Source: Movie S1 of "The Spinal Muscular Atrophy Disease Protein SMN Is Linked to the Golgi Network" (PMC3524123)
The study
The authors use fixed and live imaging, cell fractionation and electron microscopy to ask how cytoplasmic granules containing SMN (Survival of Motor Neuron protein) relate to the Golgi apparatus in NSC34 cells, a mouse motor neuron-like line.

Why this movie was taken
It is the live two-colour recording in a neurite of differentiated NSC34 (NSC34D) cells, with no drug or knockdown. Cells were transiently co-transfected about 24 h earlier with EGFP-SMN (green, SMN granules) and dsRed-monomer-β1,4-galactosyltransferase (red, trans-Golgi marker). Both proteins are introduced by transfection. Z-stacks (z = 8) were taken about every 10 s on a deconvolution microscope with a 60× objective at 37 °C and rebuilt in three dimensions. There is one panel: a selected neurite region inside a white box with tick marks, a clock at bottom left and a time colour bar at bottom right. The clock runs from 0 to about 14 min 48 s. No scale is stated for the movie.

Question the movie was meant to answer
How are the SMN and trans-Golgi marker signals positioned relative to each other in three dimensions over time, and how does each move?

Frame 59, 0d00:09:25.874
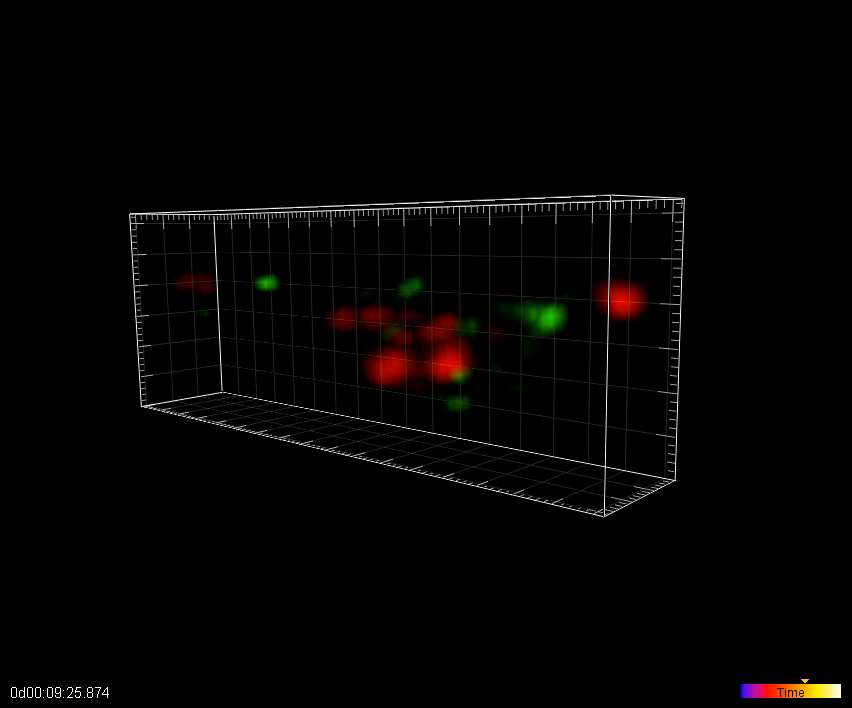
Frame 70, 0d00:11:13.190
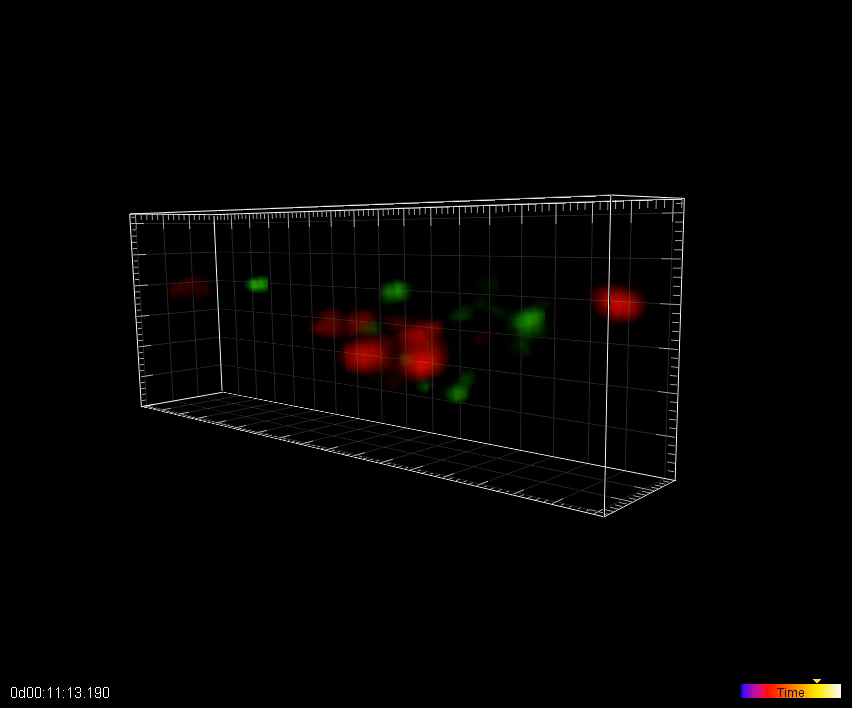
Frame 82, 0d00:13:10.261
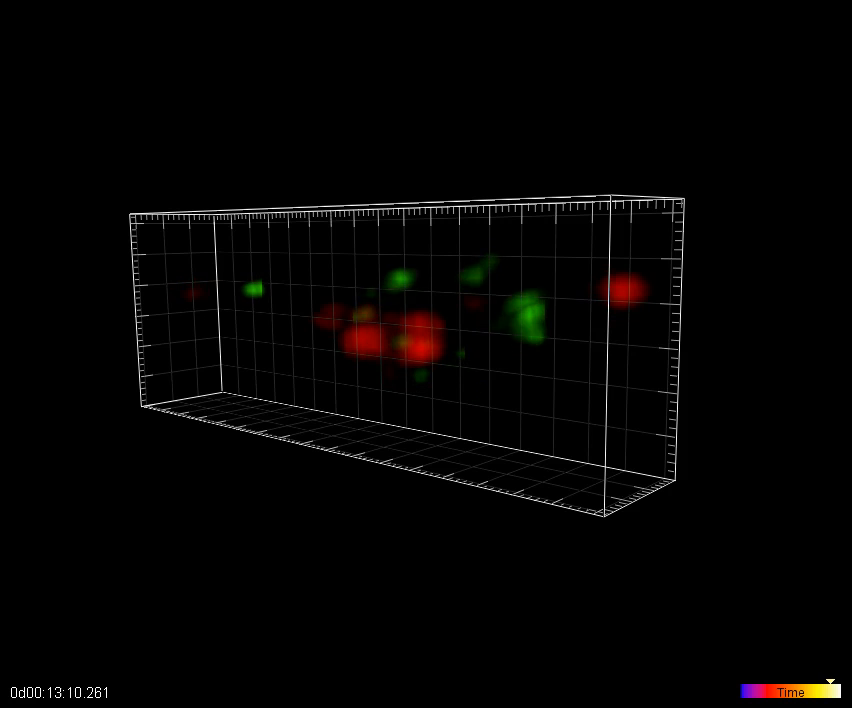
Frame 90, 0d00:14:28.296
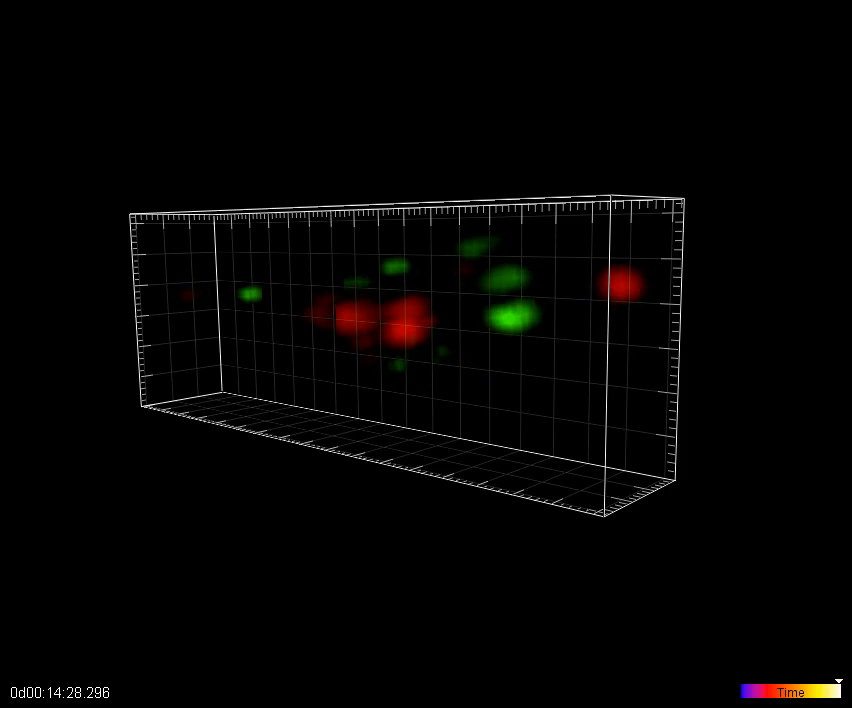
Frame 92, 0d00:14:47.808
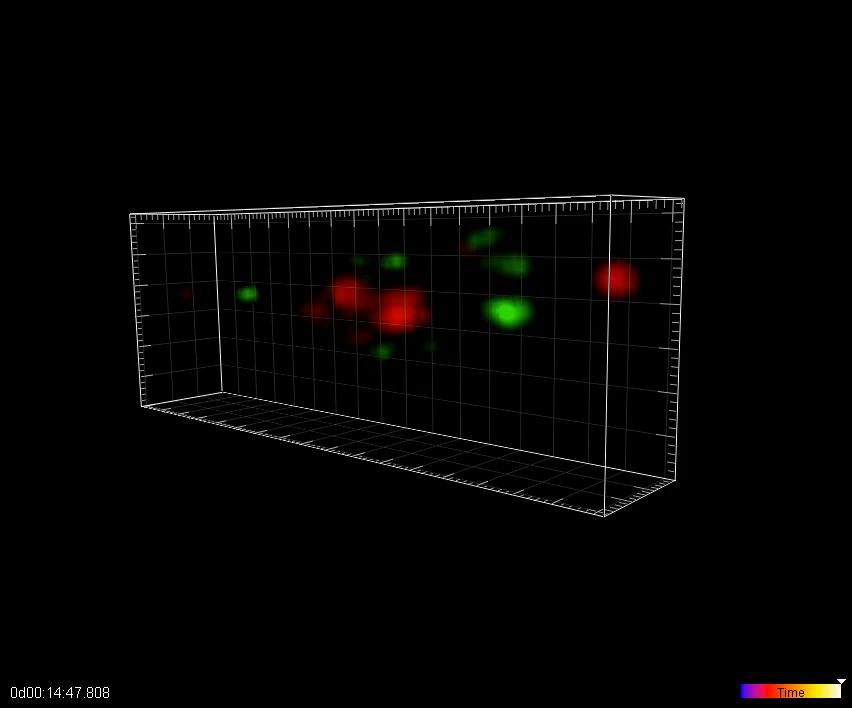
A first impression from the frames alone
The SMN cluster receives a granule without losing its internal boundary, then parts into unequal bodies, one of which becomes the brightest SMN object. Seen: a dark seam crosses the cluster by frame 76. The arriving granule meets the lower half (79-81), loses its separate outline by frames 82-84, and the lower half becomes one elongated bright body that rounds up by frame 92, while the upper half stays dim and moves off. Inference: the lower partner may have merged with the granule by relaxing to a round shape, while the upper partner did not mix, so SMN bodies of different composition or age may coexist. Elongation followed by rounding resembles liquid-like coalescence, but depth movement could also brighten the lower body.

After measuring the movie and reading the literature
Two SMN granules seem to join, neighbour separates
In one event, a moving SMN granule reaches one half of a two-part SMN cluster and can no longer be told apart from it while the other half drifts away, but in this flat view of a thick sample the change in brightness and shape cannot show whether they fused.

What cannot be settled comes first. Fusion would need a mixing test, summed intensity in the raw stacks or super-resolution, and none can be run on this rendered file. The two indirect tests that could be run, conservation of brightness and rounding, both came out against simple fusion. Everything below rests on one event in one movie.

SMN granules in this neurite meet and part. A cluster that looks like a single body in frames 71-74 has two halves with a dark seam from frame 75. A granule approaches from below and touches the lower half in frames 78-81. In frame 82 the lower lobe jumps position; two maxima are visible in frame 84 and one from frame 85 to 92. The upper half is by then separate and dimmer and moves away. So the first reader's sequence is mostly right. That the granule became part of the bright body is inferred, and near-ceiling pixels could hide a second peak.

Rounding is not a clear relaxation: aspect falls from 2.21 to 1.74, climbs back to 1.84 and 1.88, and is 1.48 only in the last frame. Lower half plus granule gave 88-108 thousand units before; the lower body averaged 158 thousand afterwards, 1.6-fold more. Reference granules dimmed in the jump step, so the gain did not change. Yet brightness in this view is not conserved even without contact between SMN bodies: the same granule went from 28 to 50 thousand and back earlier, beside Golgi signal, and 6 of 187 links of moving objects, this event included, rose at least 1.59-fold.

The source paper's Figure 1F shows how the view can mislead. At planes 36-43 the composite side view has one green cluster, and the rotated frontal view has at least two bodies. That is about five minutes earlier, so it warns rather than decides. Overlap in depth remains a strong rival (about 35%), next to ordinary joining or touching of granules (about 50%). Liquid-like coalescence (10%) and SMN bodies that refuse to mix (5%) are weakly supported.

The paper already reports constant fusion and fission of SMN granules in an axon, from another recording (Figure 3F). Fusing SMN droplets are described in stressed fibroblasts and in vitro. What is left is a single, unresolved example in which one neighbour separates. Movie S2 has no encounter to compare.

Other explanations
1. Overlap in depth, or another SMN body coming into the line of sight, with no joining: about 35%. For: Fig 1F rotated view; 8 z-planes seen obliquely; lobe jump at f82; 1.6x excess. Against: one compact maximum for 8 frames, about 80 s.

2. Liquid-like coalescence with rounding: about 10%. For: two maxima (f84) become one (f85) and aspect drops 2.21 to 1.74 by f88. Against: aspect rises again; intensity not conserved. Mean tilt in f86-91 is 14 degrees for the lower body, 11 for the upper, 7 and 8 for the left and mid puncta, which suggests shared axial blur. Counter-evidence to the blur reading: the lower body was at 32 degrees in f85 and the upper at -13 in f91.

3. SMN bodies of different composition or age that do not mix: about 5%. Compatible with two bodies staying apart, but one dye, one event and no mixing test.

4. Pure artefact: rejected as the whole story. Reference objects did not brighten. The straight right edge at x=543-544 fits a 16-pixel video block; edges recur at 399-400 and 463-464. Other edges at x=551-555 are unexplained, so a stack-edge contribution is not excluded.

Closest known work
Nearest: PMC3524123 (source; passages and Figs 1 and 3 opened). Same construct and cell line; reports SMN granules joining and parting (Fig 3F). Left as new: only the detail that in one event a neighbour separated while an arriving granule became indistinguishable from the other half.

PMC13627572 (passages opened): eYFP-SMN droplets in fibroblasts fuse into larger ones after osmotic stress. Differs: stress-induced, not neuronal.

PMC9684302 (passages opened): purified SMN droplets fuse in vitro; RNA stabilises them and sub-compartments appear inside. Differs: in vitro.

PMC10088059 (passages opened): fusion and fission of P-bodies and stress granules; fission at ER contacts. Differs: other granules.

PMC5963842 and PMC10978804 (search abstracts only, not opened): mobile SMN and SNRPB vesicles in neural cells; docking of P-bodies and stress granules limited by DDX6.

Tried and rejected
Straight right edge as proof that the stack edge cut the cluster: not usable, mostly video blocks. Global gain or bleach change as cause of the jump: rejected. Seam as a fixed pixel row: rejected. Repeated frames: no zero-difference step. Red masking as cause of the granule's earlier brightening: rejected, 50.1k without mask. Intensity conservation as a fusion test: came out against simple addition, but not decisive, because lone objects vary and the body is at the display ceiling. Rounding as a fusion test: came out against. Counting other 2-to-1 events: 5 flagged, but the detector missed the target, so no count is used. The links in a check are automatic and may include label merges (for example 1.93x at f13-14). Movie S2 as replicate: no suitable event. Crops in checks missed the object.

